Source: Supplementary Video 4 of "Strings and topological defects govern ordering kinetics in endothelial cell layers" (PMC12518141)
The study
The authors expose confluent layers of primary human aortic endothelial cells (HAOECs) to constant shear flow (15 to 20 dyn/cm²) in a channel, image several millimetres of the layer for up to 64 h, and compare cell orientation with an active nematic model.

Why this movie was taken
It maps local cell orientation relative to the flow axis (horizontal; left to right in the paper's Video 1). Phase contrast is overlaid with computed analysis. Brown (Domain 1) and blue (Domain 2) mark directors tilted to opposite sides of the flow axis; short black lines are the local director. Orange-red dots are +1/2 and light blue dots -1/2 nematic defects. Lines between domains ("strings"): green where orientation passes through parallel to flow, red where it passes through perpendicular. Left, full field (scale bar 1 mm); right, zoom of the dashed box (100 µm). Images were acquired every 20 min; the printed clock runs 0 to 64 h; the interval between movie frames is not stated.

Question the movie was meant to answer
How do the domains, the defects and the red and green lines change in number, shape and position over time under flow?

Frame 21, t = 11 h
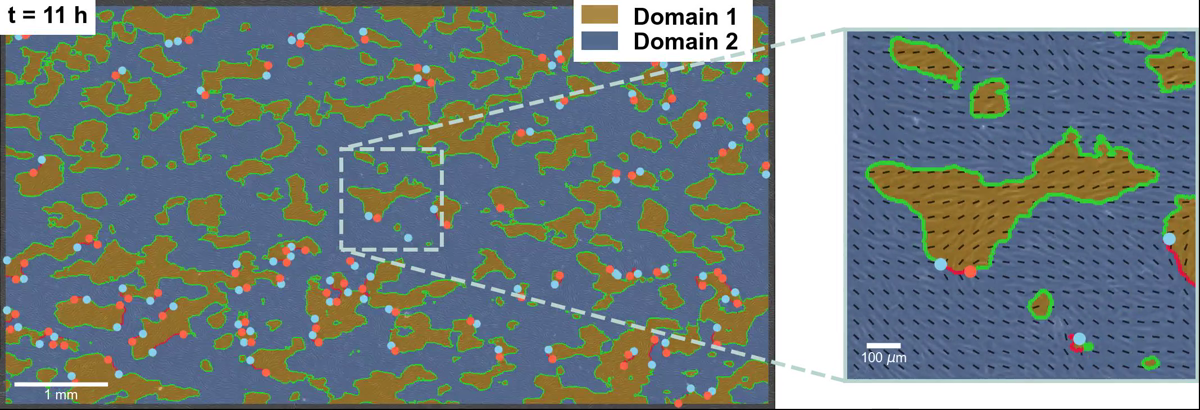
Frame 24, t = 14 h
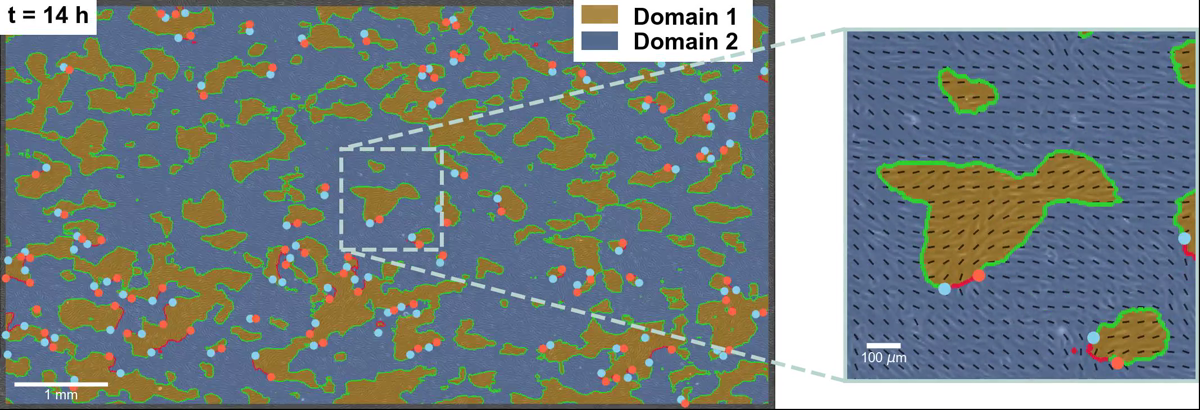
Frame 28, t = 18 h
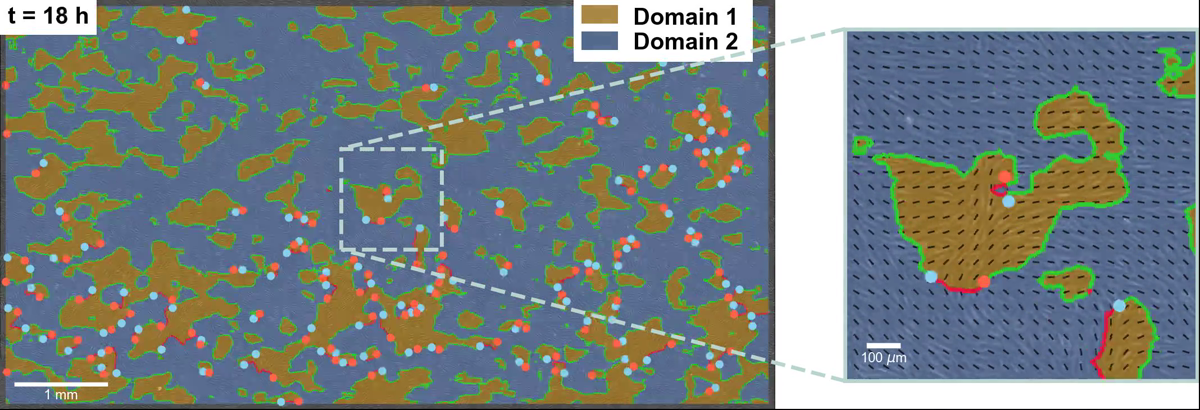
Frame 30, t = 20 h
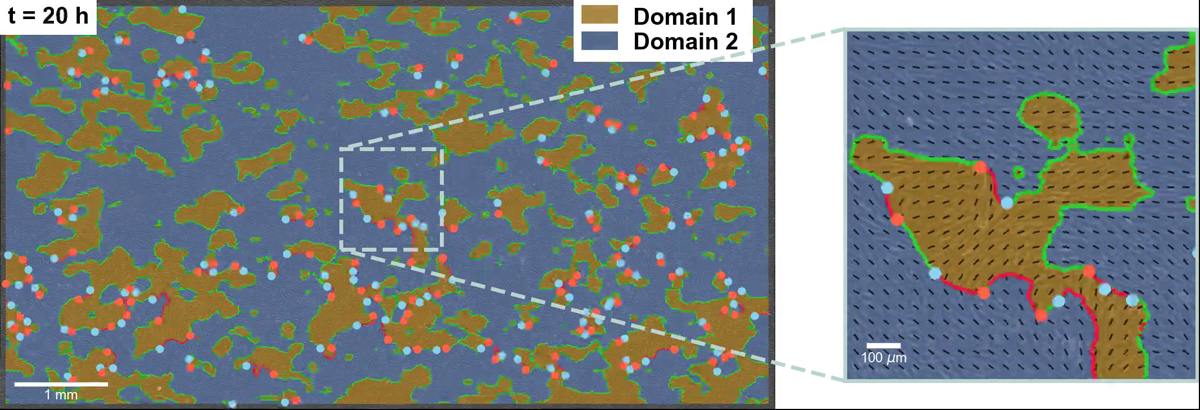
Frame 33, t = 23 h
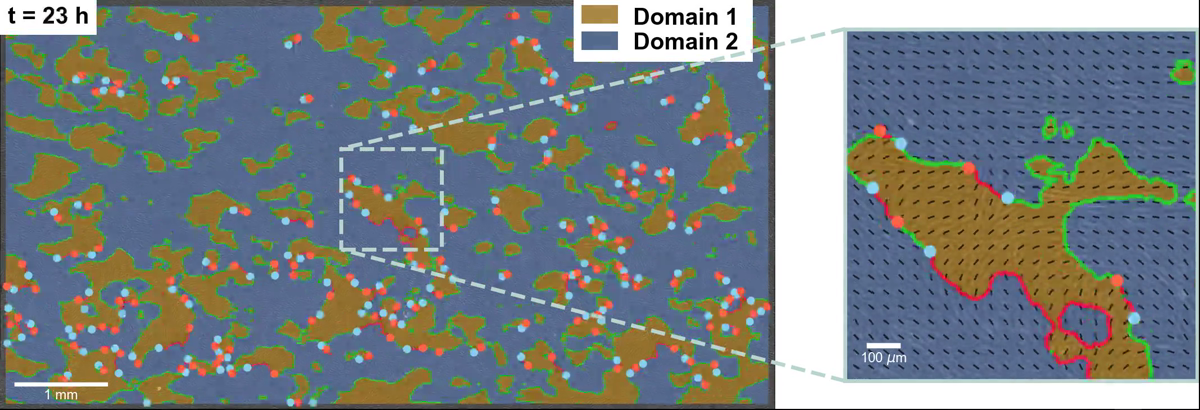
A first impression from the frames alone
Alignment reverses under constant shear: defects nearly double before clearing for good. Seen: defects fall from about 670 (0 h) to 140 (10 h), climb to about 265 (23–25 h), fall to about 180 (32 h) and reach none by the end. Different regions gain at different hours, so this is not one local accident. Known: simple relaxation in a constant aligning field should not reverse like this. Inference: first alignment is fast and passive. A slower process then destabilises it, such as active stress building in newly aligned cells, a contractility phase or a division wave, and later fades or is overcome. A change in pump shear or focus could also produce it.

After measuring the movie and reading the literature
Cell alignment under flow reverses, then completes
In one filmed sheet of artery-lining cells under steady flow, the cells first line up, then partly lose that order between about 10 and 27 hours while orientation defects double, and finally line up almost fully; the source paper reports this as its main result, in 6 of 9 experiments.

The observation is real in the one filmed layer, and it is the headline result of the source paper. Its cause is untested: activity was not manipulated, and I found no shear log.

Segmenting the dots gives 683 defects at 0 h, 140 at 10 h, 275 at 23 h, 184 at 32 h and none by the end. Order decoded from Video 2 rises to 0.74 at 6 h, falls to 0.57 at 27 h and ends at 0.85. In a raw phase-contrast inset, alignment goes from 0.63 to about zero at 26 h and then 0.94, while local coherence stays high. Cells therefore turn away from the flow and come back. A sharpness dip at 18-24 h overlaps the defect peak, but sharpness is high at 28-32 h when order is still low, so focus is not the main cause.

One part is weaker than stated. Local defect counts peak at different hours, but order falls and recovers in 39 of 40 tiles, mostly with minima at 25-29 h. The event is sheet-wide rather than a sequence of regions.

The paper plots this curve in Fig. 1i, names the phases and reports it in 6 of 9 experiments. No other movie is shown to be an experimental replicate, so I could not count replicates. The reader's main inference, active stress that destabilises early alignment, is the authors' own. Simulations with constant activity reproduce the curve, and turning active stress off removes it. A division wave is disfavoured.

Some results sit awkwardly with that account. Cells become rounder at about 10-20 h (ED Fig. 1). They also slow: in Video 7 median arrow length falls from 16.1 to 8.2 px between 9 and 24 h and later recovers, in both directions of motion. Video 6 agrees, and ED Fig. 8 shows it in snapshots. Weaker downstream motion could mean a change of cell state, with transient tension as in other flow-adapting endothelium, or, less likely given recurrence, a fall in shear. It might also occur in the model, which I did not test. Another run in ED Fig. 1f has two defect peaks and strong perpendicular alignment, so the three-step course is not universal.

I put about 95% on real biological disordering and about 50% on constant-activity instability as its main cause. As submitted, the finding adds nothing beyond PMC12518141. A follow-up would log shear and measure speed, shape and order together in replicates.

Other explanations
(1) Change of cell state (a second adaptation to flow: rounding, slowing, loss of downstream motion, then re-elongation), with dealignment following. For: ED Fig. 1a-c rounding near 20 h, before the order minimum at 27 h; slowing in Videos 6 and 7 and visible in ED Fig. 8 at 25 h versus 10 and 60 h; a transient rise and relaxation of strain energy in other flow-adapting endothelium. Against: the model needs no such change; ED Fig. 1 does not say which experiment was measured; no lead-lag test in replicates. About 35%.
(2) Pump or shear fall. For: no shear log found; downstream motion weakens at 17-35 h. Against: recurrence in 6 of 9 experiments and a reported density dependence. About 8%.
(3) Division wave. Against: about 10% density gain over two days and no division-defect association in more than 50 divisions per condition. About 2%.
(4) Focus or director artefact. For: sharpness dip at 18-24 h. Against: order stays low when sharpness is high; coherence preserved; turned cells visible. About 4%.
(5) Regional accident. Against: 39 of 40 tiles. About 1%.

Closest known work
Nearest: PMC12518141 (source, opened): same data, same result, same proposed class of cause. Nothing in the submitted finding is left as new.
PMC9165505 (opened, selected passages): endothelium as a nematic in an external field, with strain energy that rises and then relaxes during adaptation to flow. Differs: no defect rebound at constant shear in the passages read.
PMC3164210 (opened, selected passages): biphasic JNK2 activation under flow in bovine cells, second peak at 6 h, reduced on collagen. Differs: no transient dealignment in the passages read.
PMC11420013 and PMC7960671: abstract openings only, not opened.

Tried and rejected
Focus loss: rejected as main cause, though sharpness dips at 18-24 h. Spliced or repeated frames: none after the title card. Sequential regional wave: not supported, order minima cluster at 25-29 h. Rotation as sole cause of the fall in x-velocity: rejected, since vertical arrow extent also shrinks. Full-field structure tensor on downsampled Video 1: not usable. Hue decoding assumes a linear colour wheel; it reproduces Fig. 1i closely after the first hours. Arrow lengths include short-arrow heads and a partly hidden field, so ratios are approximate.

